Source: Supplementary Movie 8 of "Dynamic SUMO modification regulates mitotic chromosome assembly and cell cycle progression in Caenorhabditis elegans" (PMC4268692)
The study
The authors use the first division of the C. elegans embryo to study attachment and removal of the small protein modifier SUMO, using live imaging, RNAi, immunostaining and in vitro assays.

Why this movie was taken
To follow SUMO and the kinase AIR-2 (Aurora B orthologue) in the same living embryo. It carries mCherry-SMO-1(GG), the processed form of the only worm SUMO, and GFP-AIR-2; no RNAi treatment is stated. Two grey-scale panels show the same field, one per marker. The caption says left mCherry (SUMO), right GFP (AIR-2), but the look of the frames suggests the panels may be swapped, so treat this assignment as unsure. Neither marker is a general DNA label. Images were taken every 10 s; 44 frames would cover about 7 min if each is one time point. No clock or scale bar is visible in the frames supplied.

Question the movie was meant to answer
Where is each of the two proteins during the first embryonic division, how does its signal change over time, and how do the two patterns compare?

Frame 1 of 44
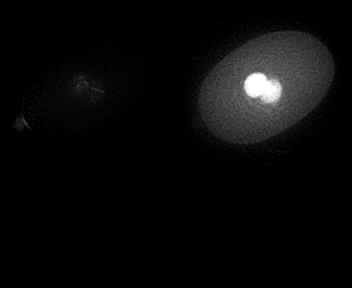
This is a one-cell *C. elegans* embryo, in which the maternal and paternal pronuclei meet, move to the centre and place their chromosomes on a shared spindle. SUMO is attached to target proteins by an E1–E2–E3 enzyme cascade and removed by proteases, so its location can change within minutes. AIR-2 is the kinase of the chromosomal passenger complex; in other work it concentrates on condensed mitotic chromosomes, then moves to the central spindle at anaphase. The movie asks whether SUMO follows the same route.

The embryo is now probably in late prophase. Two pronuclei touch near its centre, and one protein fills them far above an even cytoplasmic pool, so the nuclear envelopes still hold it in. That protein is almost certainly SUMO, with the panels swapped from the caption: mCherry-SUMO fills the pronuclei in the same way in a companion embryo whose other marker is a histone. The signal is clipped, which could hide any chromosomal SUMO; the second pronucleus is dimmer, perhaps from focus or early leakage.

AIR-2 is faint: small spots and strands in one pronucleus and a thin rod in the other, probably condensing chromosomes, within a weak haze that fills both pronuclei. The haze may be soluble AIR-2 or chromosomes above and below focus. A bright AIR-2 patch at one end of the embryo is probably polar-body material left from meiosis, which would make that end anterior. No spindle pattern is visible yet.

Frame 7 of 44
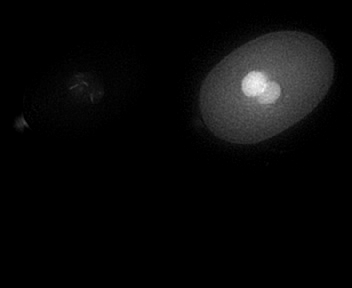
Both pronuclei start to lose their SUMO store, probably because their nuclear envelopes are becoming permeable as the embryo enters mitosis. Over the last 20 s the second pronucleus dims by about a quarter and the first drops out of saturation, while the cytoplasm brightens by about 5%. SUMO is therefore moving out, not just bleaching. The second pronucleus fades slightly before this, with no gain in the cytoplasm, so focus could explain that part. The first is clipped for most of the interval, so which one leaks first cannot be told. The round outlines persist, so the pores have probably opened before the membranes have come apart. The pronuclei lie side by side across the embryo's long axis, so the unseen centrosomes between them have probably already rotated into line for the spindle.

As the saturation lifts, a few small SUMO foci appear where the pronuclei meet. These may be the first chromosomal SUMO, although overlap of the two pronuclei could add to the signal there.

AIR-2 stays faint, on short, separate rods that shift within each pronucleus, fitting condensed chromosomes not yet gathered on a plate. SUMO and AIR-2 therefore still differ: SUMO fills the nucleoplasm, while AIR-2 marks the rods.

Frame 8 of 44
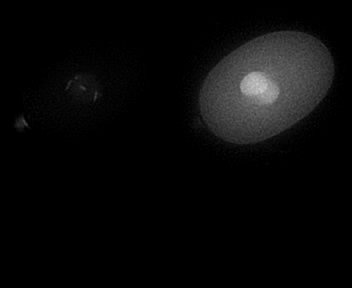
The pronuclei lose much more of their SUMO store in this single step, so the envelopes are probably now freely permeable and soluble SUMO is spilling into the cytoplasm. Their combined excess falls by about a third in 10 s, too fast for bleaching alone, and the much larger cytoplasm brightens by about 4% at the same time, as expected if it dilutes what escapes. SUMO in the pronuclei is still more than twice the cytoplasmic level, so the space has not equilibrated.

The first pronucleus also becomes slightly oval, stretched obliquely toward its neighbour and not along the embryo's long axis, and the notch between the two fills in. A softening envelope pulled by microtubules, or the two pronuclei pressing together, could explain this, though neither marker shows membranes or microtubules.

The SUMO foci at the junction have faded to weak granules, so the earlier idea that they were chromosomal remains unproven. AIR-2 rods have shifted and are slightly clearer, still separate rather than on a plate, so the chromosomes have probably not yet congressed. SUMO shows no convincing matching rods.

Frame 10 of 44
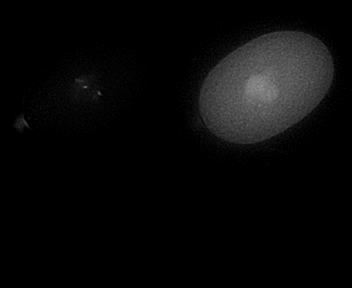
The pronuclei release most of the SUMO they still held, within about 20 s. The larger drop comes in the first 10 s, when one side of the first pronucleus looks flattened. By the end their centres are still about a third brighter than the cytoplasm around them, and the joint outline of the two pronuclei is dim but still visible. Meanwhile the cytoplasm keeps brightening. Soluble SUMO therefore passes freely but has not fully mixed. Envelope remnants probably still bound the space: in other work on this zygote, permeabilization starts near the centrosomes, while lamina and some nucleoporins stay around the spindle until anaphase [PMC10355831]. SUMO bound to targets could add to the remaining excess.

AIR-2 changes from scattered rods to a few compact, brighter spots and a short streak, roughly in line across the embryo's long axis. The chromosomes are probably being captured by microtubules and starting to gather where the metaphase plate should form, though rods turning end-on or leaving focus could add to this. The faint SUMO granules do not convincingly match the AIR-2 spots, so chromosomal SUMO is still not demonstrated.

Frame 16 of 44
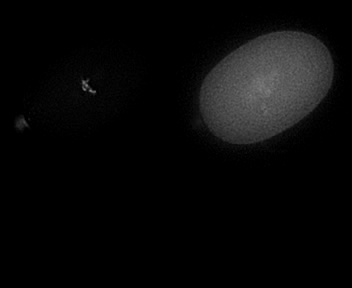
The chromosomes are now congressing, so the embryo is probably in prometaphase. Over about 40 s the separate AIR-2 rods first line up across the embryo's long axis, then draw together into one compact, brighter cluster near the centre. Spindle microtubules are probably pushing and pulling maternal and paternal chromosomes toward a common plate. The cluster then keeps rearranging and is still ragged, with a short arm, so it is not yet a tidy metaphase plate. The total AIR-2 signal in the region does not rise while the cluster brightens, and the pronuclear haze fades. Crowding and better focus, perhaps with AIR-2 binding from the soluble pool, therefore explain the brightening better than newly arriving AIR-2.

SUMO continues to lose its nuclear excess, quickly at first, then levels off as a faint, borderless haze around the AIR-2 cluster. This could be SUMO lingering in the spindle region or weakly bound near chromosomes; no SUMO structure yet matches the AIR-2 cluster. A few SUMO granules brighten and fade off to one side, away from AIR-2, so those are not chromosomal.

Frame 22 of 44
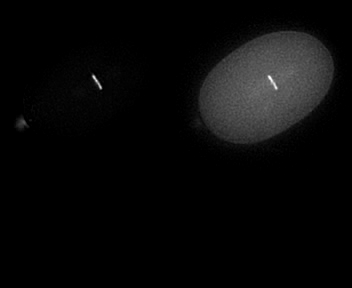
The chromosomes reach metaphase, and SUMO now joins AIR-2 on them. AIR-2 goes from a ragged cluster to a narrow band by about 20 s and a straight plate by about 40 s, as microtubules probably balance the chromosomes between the two poles. The plate also turns square to the embryo's long axis and shifts away from the polar-body end by about 8% of the embryo's length. Faint glows flanking the plate, probably the spindle-pole regions, move the same way, so the whole spindle is shifting. This fits the posterior spindle displacement known from this division.

SUMO first shows a faint trace on the chromosomes about 10 s in, then brightens steadily into a bar matching the AIR-2 plate. Packing and an edge-on view may help, but SUMO keeps rising after the plate is compact, and its total there more than doubles while AIR-2's grows by only about a quarter. AIR-2 was already bright while SUMO was undetectable there, which argues against simple bleed-through. SUMO is therefore probably being conjugated to chromosomal proteins faster than proteases remove it. In a companion embryo depleted of UBC-9, the conjugating enzyme, no SUMO plate forms although the chromosomes align, so free SUMO does not simply stick there. Whether AIR-2 itself is a target cannot be told from overlap.

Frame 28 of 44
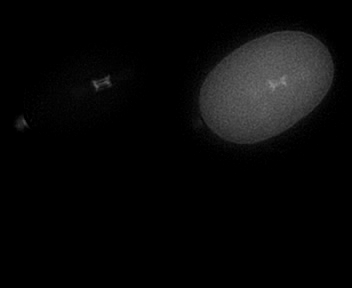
The embryo enters anaphase, and SUMO and AIR-2 are redistributed together. The plate holds for about 20 s with both markers bright, then thickens in one 10 s step and splits into two sets that separate along the embryo's long axis. Sister chromatids have probably been released by separase cutting cohesin, then pulled apart by spindle forces, though neither was imaged.

AIR-2 begins to bridge the gap almost at once, and by the end two clear strands run between the sets. It is probably shifting from chromosomes onto microtubules of the forming central spindle. Its brightest points fade by more than half, but its total stays about constant, so AIR-2 is spreading out and not being lost. Some AIR-2 remains at the separating sets, whose outer ends flare.

SUMO follows the chromosomes through the split at full strength, on both sets with a weak link between them, and only then declines. By the end its total has fallen by about a quarter, leaving dim sets and faint traces in the gap. AIR-2 keeps its total through the same steps, so spreading or focus alone does not explain the SUMO loss. SUMO proteases probably now outpace conjugation, although release of non-covalently bound SUMO is also possible.

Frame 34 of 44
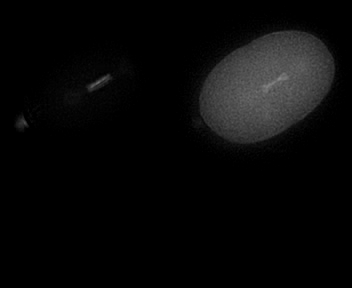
The embryo is in mid-to-late anaphase, building a central spindle between the separating chromosomes. AIR-2 loses its flared ends and forms a longer, narrower, parallel bundle, lengthening fastest in the first 20 s. It has probably now largely left the chromosomes for overlapping microtubules, which the passenger complex helps organise elsewhere. The bundle tilts back and forth by 10–18° at almost every 10 s step, fitting spindle rocking, in which cortical motors are known to pull the asters in turn. The faint glows beyond each end, probably the spindle-pole regions, move apart as the bundle lengthens. Pole separation therefore probably does much of the work of moving the chromosomes apart.

SUMO falls a little further in the first 10 s, then stays weak but steady, and its link becomes a clear thin line along the AIR-2 bundle, with broader ends. Some SUMO therefore probably reaches the central spindle, bound or conjugated. SUMO draws a similar line in a companion embryo that carries a labelled histone in place of AIR-2, so bleed-through is not needed to explain it.

By the end, the cell outline flattens slightly on both sides level with the spindle middle, possibly the first hint of the furrow.

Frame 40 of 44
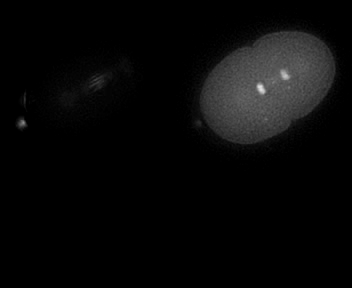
The embryo passes from late anaphase into telophase, and SUMO and AIR-2 now part ways. SUMO returns to both chromosome sets, hardly at all for about 20 s, then strongly, with the anterior set (nearer the presumed polar body) ahead. The anterior set leads in companion embryos too. The sets move only slightly farther apart. New nuclear envelopes are probably forming and importing SUMO, while conjugation to chromatin may also retain it; the compact, lobed shapes fit chromatin or very small nuclei.

AIR-2 stays between the sets, dimming and resolving into several parallel strands, probably midzone microtubule bundles being spread or seen in a different plane. The SUMO link breaks into faint dots while AIR-2 strands persist, suggesting SUMO release there. SUMO's midzone line likewise shrinks to a dot as the nuclei refill in a companion embryo without labelled AIR-2. The bright SUMO sets, where AIR-2 is weak, cannot be bleed-through.

The suspected furrow is confirmed: both sides indent level with the midzone, one more sharply, as cortical actomyosin probably contracts. It lies slightly posterior of centre, foreshadowing unequal daughters.

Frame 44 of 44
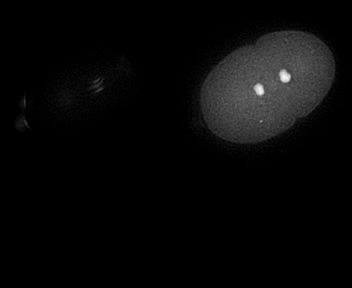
The embryo is in telophase, and the two daughter nuclei are probably taking SUMO back in. SUMO rises steadily on both chromosome sets until a plateau in the last step, and they stay about as far apart but grow from narrow bars into broader, rounder, lobed bodies. The posterior set catches up, and the two end within about 10% of each other. The cytoplasm dims by about 4% meanwhile, which fits import. Decondensing chromatin inside a new envelope that imports SUMO would explain both the swelling and the brightening. Conjugation may also contribute, and a focus shift, suggested by the fading polar-body spot, could affect the final sizes and levels.

AIR-2 does not follow SUMO. Its midzone strands shorten and separate into about three bowed lines and lose about a fifth of their total signal, though the lines themselves stay sharp. They are probably bundles with shrinking microtubule overlap. SUMO's midzone dots fade to almost nothing while these strands persist. The furrow stays shallow, barely deeper than 40 s earlier, so cytokinesis is unfinished.

Overall, SUMO and AIR-2 coincide on the metaphase plate and, weakly for SUMO, on the early central spindle. SUMO then returns to the forming nuclei while AIR-2 stays between them. Overlap alone cannot show that AIR-2 is SUMO-modified.

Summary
Times assume 10 s per step; the first image appears twice, so they are counted from its second copy. The one-cell embryo holds SUMO far above the cytoplasmic level in two pronuclei until their envelopes leak. The pool falls sharply around 40–80 s while the cytoplasm brightens by about 15%, so SUMO is released, not bleached. AIR-2 marks rods that are probably condensed chromosomes. Microtubules probably gather these into a ragged cluster by 120–140 s and a straight metaphase plate by about 200 s. SUMO appears on the chromosomes from about 150 s and builds up to match the AIR-2 plate, suggesting that conjugation temporarily outpaces removal.

At about 230 s the plate begins to split. AIR-2 moves onto the forming central spindle with its total preserved. SUMO stays on both sets through the split, then loses about a third of its signal and leaves a weak line along the AIR-2 bundle, clearest near 330 s. From about 350 s SUMO returns strongly to both chromosome sets, probably through import into new nuclei, perhaps with chromatin conjugation. AIR-2 stays between them on shortening strands. A furrow forms around the midzone from about 340 s but stays shallow, and cytokinesis is unfinished at 420 s.

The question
The movie answers the question partly: the sequence is clear, but the mechanism is not. SUMO fills the pronuclei while AIR-2 marks rods (frames 1–8). The two coincide on the metaphase plate (frame 22), where SUMO arrives after AIR-2. In anaphase AIR-2 occupies the central spindle, and SUMO follows weakly with broader ends (frame 34). In telophase they separate: SUMO on both nuclei, AIR-2 between them (frames 40–44).

The panels are swapped from the caption: in companion embryos SUMO fills the pronuclei and AIR-2 draws the central-spindle strands. SUMO's midzone line also appears in a companion embryo without labelled AIR-2, so bleed-through need not explain it. In a UBC-9-depleted embryo SUMO leaves the pronuclei but never marks the plate, so the chromosomal signal depends on conjugation. Overlap cannot show that AIR-2 is the target, although AIR-2 can be sumoylated in vitro [PMC6138424].

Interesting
First, the pronuclei stay visible as a bounded, slightly brighter space after most SUMO has escaped. Remnant envelopes may slow its mixing, as other work on this zygote suggests [PMC10355831]. I am fairly confident of the lingering excess but not of its cause; a nucleoporin marker and an inert nuclear protein in the same embryo would test this.

Second, SUMO becomes detectable on chromosomes only after most of its nuclear pool disperses, well after AIR-2, and leaves them only after the sisters have separated. Its local attachment may be switched on near metaphase and reversed in anaphase. The timing is fairly secure, although early saturation and haze could hide weak signal. The UBC-9 embryo supports conjugation; which ligase, protease and targets set the timing is a guess, to be tested by depleting each with a histone marker.

Third, SUMO returns sooner to the anterior set, here and in two companion embryos, before the posterior set catches up. The forming nuclei may differ in import or chromatin decondensation. The lead is repeatable, but the final size difference is not. Three-dimensional imaging with envelope, histone and import reporters, then in polarity mutants, would test this.

